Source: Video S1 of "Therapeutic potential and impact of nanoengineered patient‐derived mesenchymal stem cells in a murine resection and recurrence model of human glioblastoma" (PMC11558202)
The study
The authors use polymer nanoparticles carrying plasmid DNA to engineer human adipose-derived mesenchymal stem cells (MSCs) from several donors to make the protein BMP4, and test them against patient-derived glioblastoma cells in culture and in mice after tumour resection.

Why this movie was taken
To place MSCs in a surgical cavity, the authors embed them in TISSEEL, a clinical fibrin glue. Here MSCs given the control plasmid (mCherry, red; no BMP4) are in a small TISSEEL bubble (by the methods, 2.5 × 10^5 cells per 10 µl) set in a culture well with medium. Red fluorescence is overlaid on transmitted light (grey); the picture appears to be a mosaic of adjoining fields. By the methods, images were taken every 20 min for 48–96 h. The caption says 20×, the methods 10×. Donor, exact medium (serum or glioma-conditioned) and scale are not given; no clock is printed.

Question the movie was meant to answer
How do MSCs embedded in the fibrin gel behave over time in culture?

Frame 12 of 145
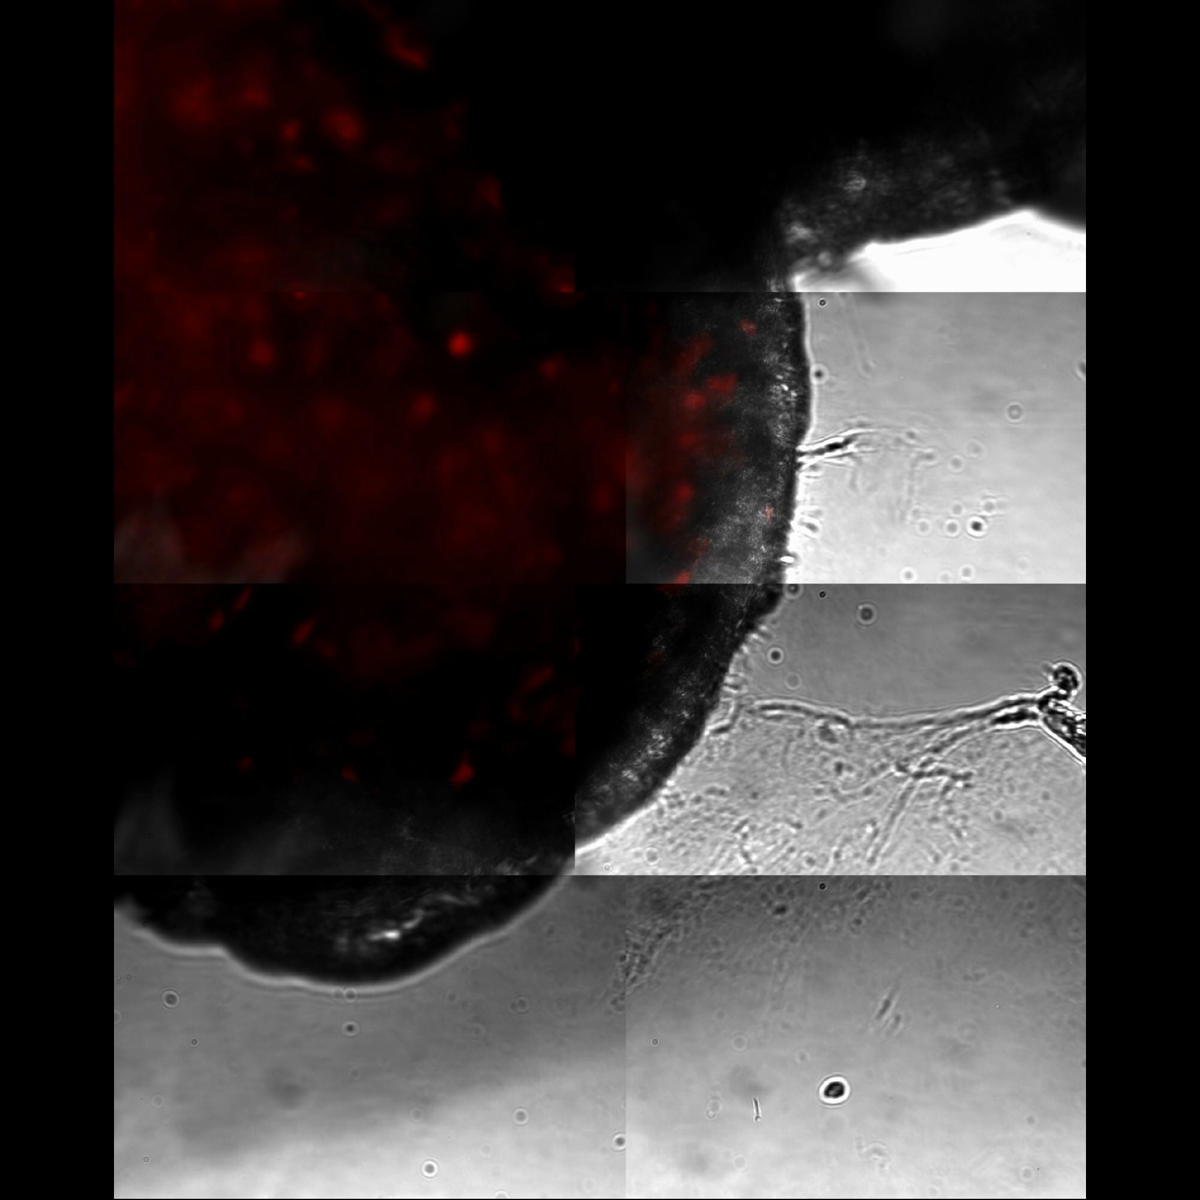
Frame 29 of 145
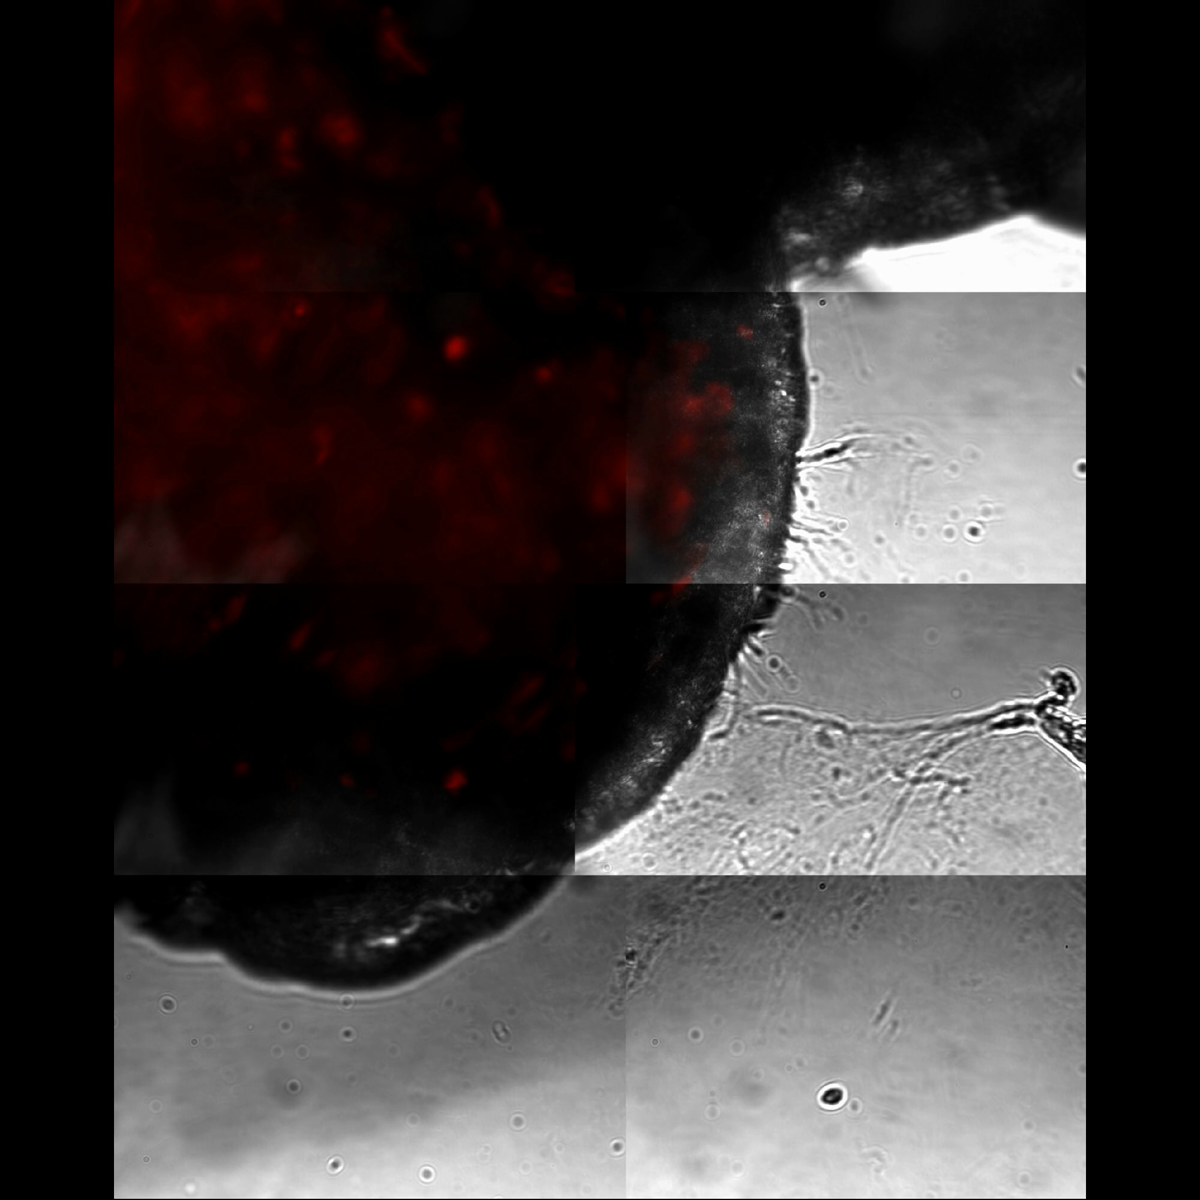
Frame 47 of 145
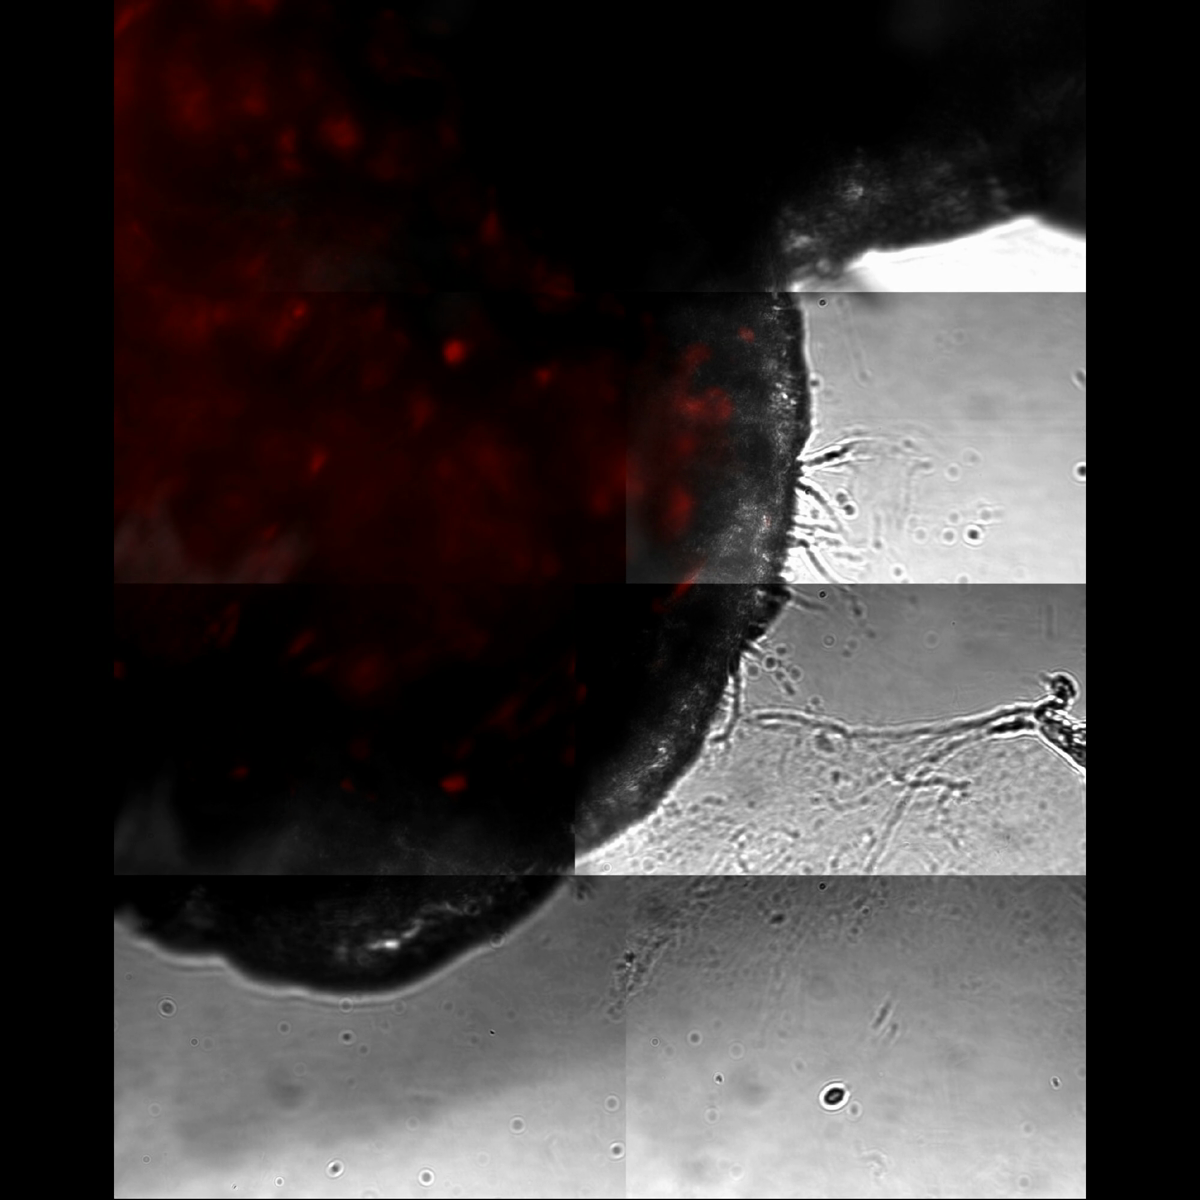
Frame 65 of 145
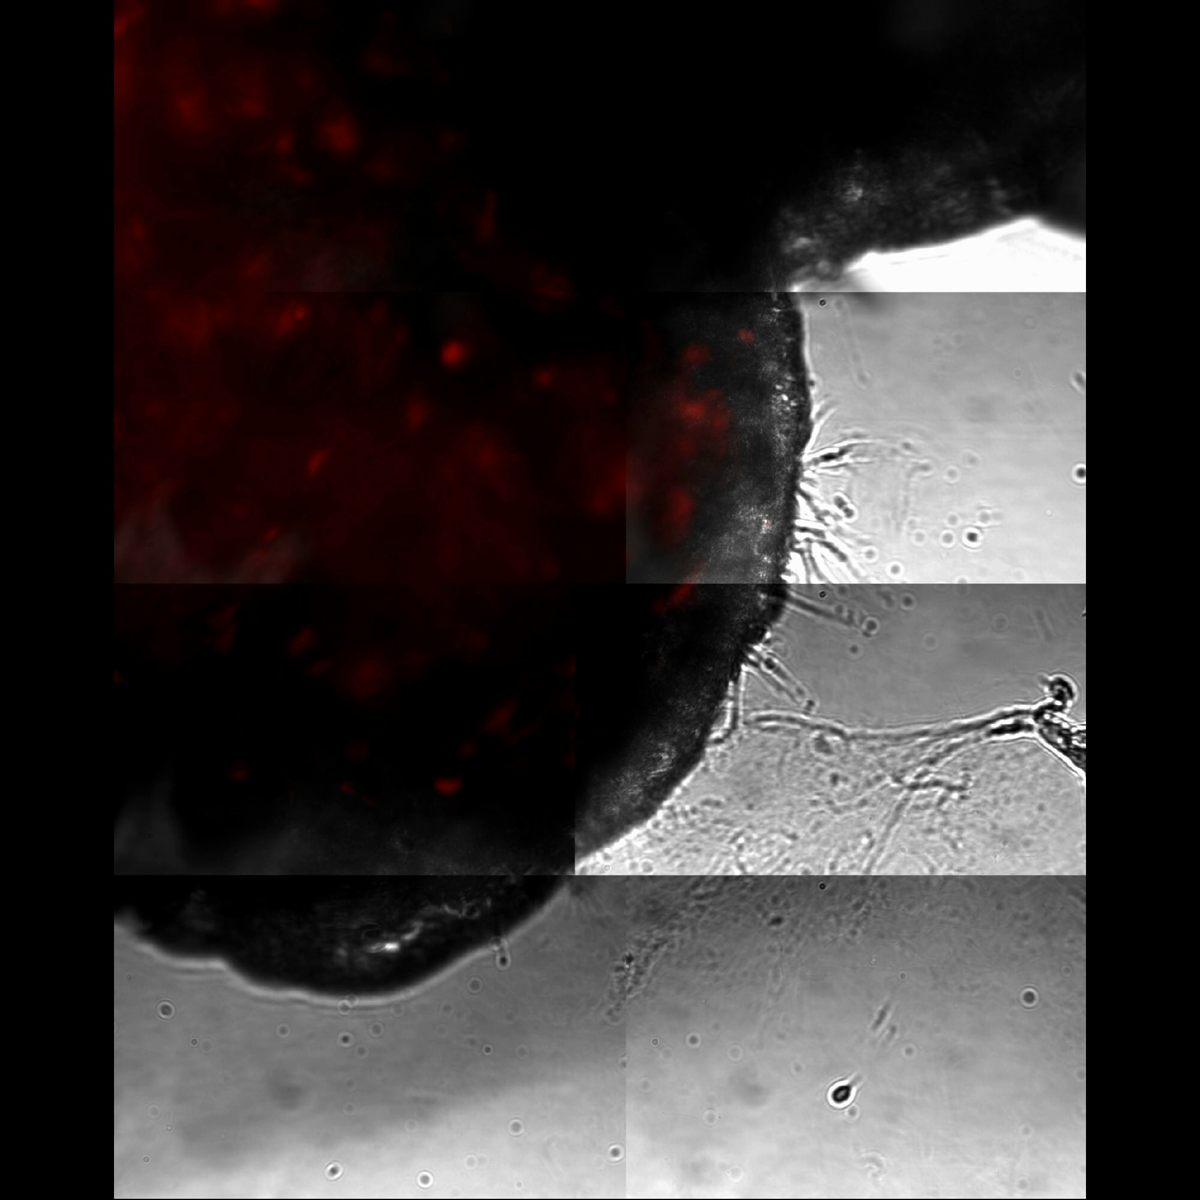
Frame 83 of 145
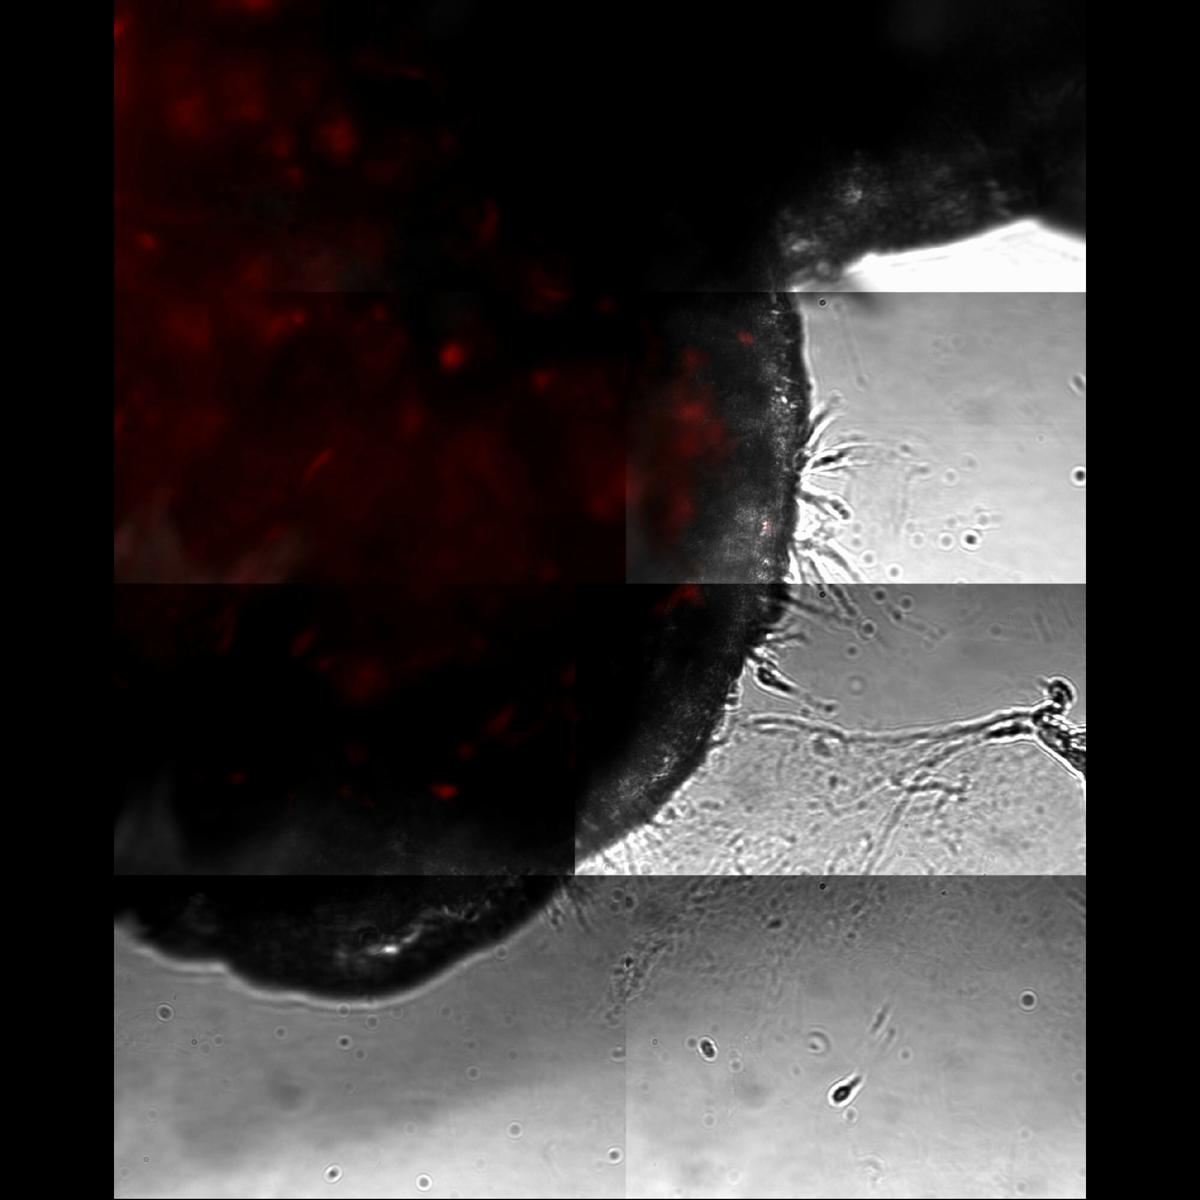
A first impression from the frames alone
The cells that leave show no visible mCherry, although labelled cells lie just behind the sprouting flank. Seen: all processes, the freed cell, the second spindle and the lower fan lack visible mCherry through to the end, while labelled cells lie just inside the same flank and mostly stay put. A labelled speck close to the rim remains visible over transmitted light, so the overlay can show signal at the margin. Established: transient nanoparticle transfection labels only part of a population, and expression per cell varies. Inference: escapees may be untransfected or weakly expressing, or transfection and high expression may reduce motility. The last case would matter for therapy, because the cells reaching tumour would be the ones not making the payload. Display cut-off, thin cell profiles and chance with few escapees remain ordinary explanations.

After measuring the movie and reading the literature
Escaping stem cells show no red label
None of the roughly 25-35 cells or processes that emerge from the fibrin drop shows red in this movie, but the edge beside them shows almost no red either, so this does not show that unlabelled cells leave preferentially.

Two tests that would decide the matter cannot be run here: the raw mCherry signal of the emerging cells, and the depth they came from. There is one movie of one clot.

The observation itself is right. Of roughly 25-35 emerging cells and processes, none shows red: 0 of 52.9 million pixels outside the sprouting margin, in all 145 frames. Fully freed cells number only one or two. Bright light does not hide the label, because a red speck at the rim stays visible over grey and moderate red added artificially survives simulated compression. A cell as red as the two strongest rim objects would have been seen; one with the median red of isolated labelled objects would be marginal once spread. The exact zero shows the display is clipped, so weak expression is not excluded.

The contrast does not show selective leaving. Close behind the rim (12-50 px) only about 3% of cell-sized positions are red at frame 1, so 20 negative emergents would be expected about half the time. Along the lower margin, where most emergents are, none is red at that depth. One measurement goes the other way: 50-80 px behind the rim 19% of positions are red, and 40% at the upper flank. If emergents came from there, finding none red would be unlikely by chance (about 1-2%), although part of that red is blurred haze. Because their origin is unseen, a bias cannot be excluded. The labelled group as a whole stays put; most of its apparent shift is drift shared with gel and floor.

The paper gives ordinary reasons for unlabelled cells. About 15, 44 or 61% of cells are transfected depending on donor (Figure 1c). Figure 5e shows the same grey escapees without comment. Figure 5f and g show mCherry-coloured cells that left the gel for brain slice and brain, so labelled cells can leave. In Figure 2 control-nanoparticle cells do not generally look less migratory than untreated cells, by eye.

I conclude, at about 0.7, that a scarcity of visibly red cells near the rim and a clipped display are enough to explain the contrast. Whether the emergents are untransfected or merely dim is untested. A motility cost of expression stands at about 0.06. The nearest paper opened, besides the source, asks the question only for whole populations (PMC5342434). Raw mCherry with a uniform counter-label would settle it. The practical point is narrow: this video does not itself show labelled cells escaping; Figure 5f,g must carry that claim.

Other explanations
1. Emergents truly untransfected or very weak, with no link to motility: about 0.7 that most are; overlaps the best explanation. Against it as the only cause: if every transfected cell were visible, 0 of 10 has probability 0.21 at 15% efficiency, 0.003 at 44%, 0.0001 at 61%; donor is unstated. Untested.
2. mCherry present but below the display cut-off: about 0.3 for some emergents. For: exact zero; a median labelled object spread thin would be marginal. Against: a cell as red as the two strong rim objects would show. Untested without raw data.
3. Transfection or high expression slows leaving: about 0.06. For: the red group stays put; red is common at 50-80 px behind the flank while 0 emergents are red. Against: Figure 5f shows many mCherry-coloured cells within a brain slice and 5g shows red cells away from the implant; in Figure 2 images MSC-NP does not look less migratory than naive MSC in most panels (MSC2 in control medium shows slightly fewer; by eye, naive not plotted, nuclei only).
4. Bright transmitted light hides red: rejected as main cause; 2-21% of ellipse pixels exceed 230 and added red survives.
5. Focal plane or opaque edge hides rim red: about 0.3 contributor, untested; two specks near the rim stay visible.

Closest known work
PMC11558202 (source, opened): nearest. Same experiment: escape, partial transfection, mCherry+ cells outside the gel; passages read do not compare label inside and outside in the movie.
PMC5342434 (opened, passages): asks whether mRNA transfection harms MSC migration toward glioma, by transwell; same question at population level; no fibrin, and no label comparison of leavers and stayers in the passages read.
PMC6164849 (opened, passages): human MSC outgrowth through fibrin by time-lapse; dense fibrin slows migration; no transfection label in the passages read.
PMC8700287, PMC9115686 (search results only, not opened): nucleofection of adipose MSCs; FLOSEAL-encapsulated neural stem cells.
Left as new: only the description that 0 of about 25-35 emergents in one clot show displayed red. No paper comparing transgene expression in leavers and stayers turned up in 8 searches of titles and abstracts.

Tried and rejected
Faint red in emergents: nothing to recover, channel clipped. Transmitted light hiding red: rejected. First spike-in failed to segment the freed cell, redone with ellipses, one of which missed. Red cells retreating from the rim: fixed-frame fall at 60-80 px (8.9 to 2.2) shrank to 3.7 to 1.6 after drift correction, partly shared dimming; not claimed. My first draft took a 1% base rate from seeding density; the measured rate is higher (2.6-3.7%, and 19% deeper), so the chance of no red in 20 drops from about 0.8 to about 0.5 and my confidence from 0.8 to 0.7. Red haze halves across the seam at y=583 (18.9 to 9.4), so red should not be compared between tiles.

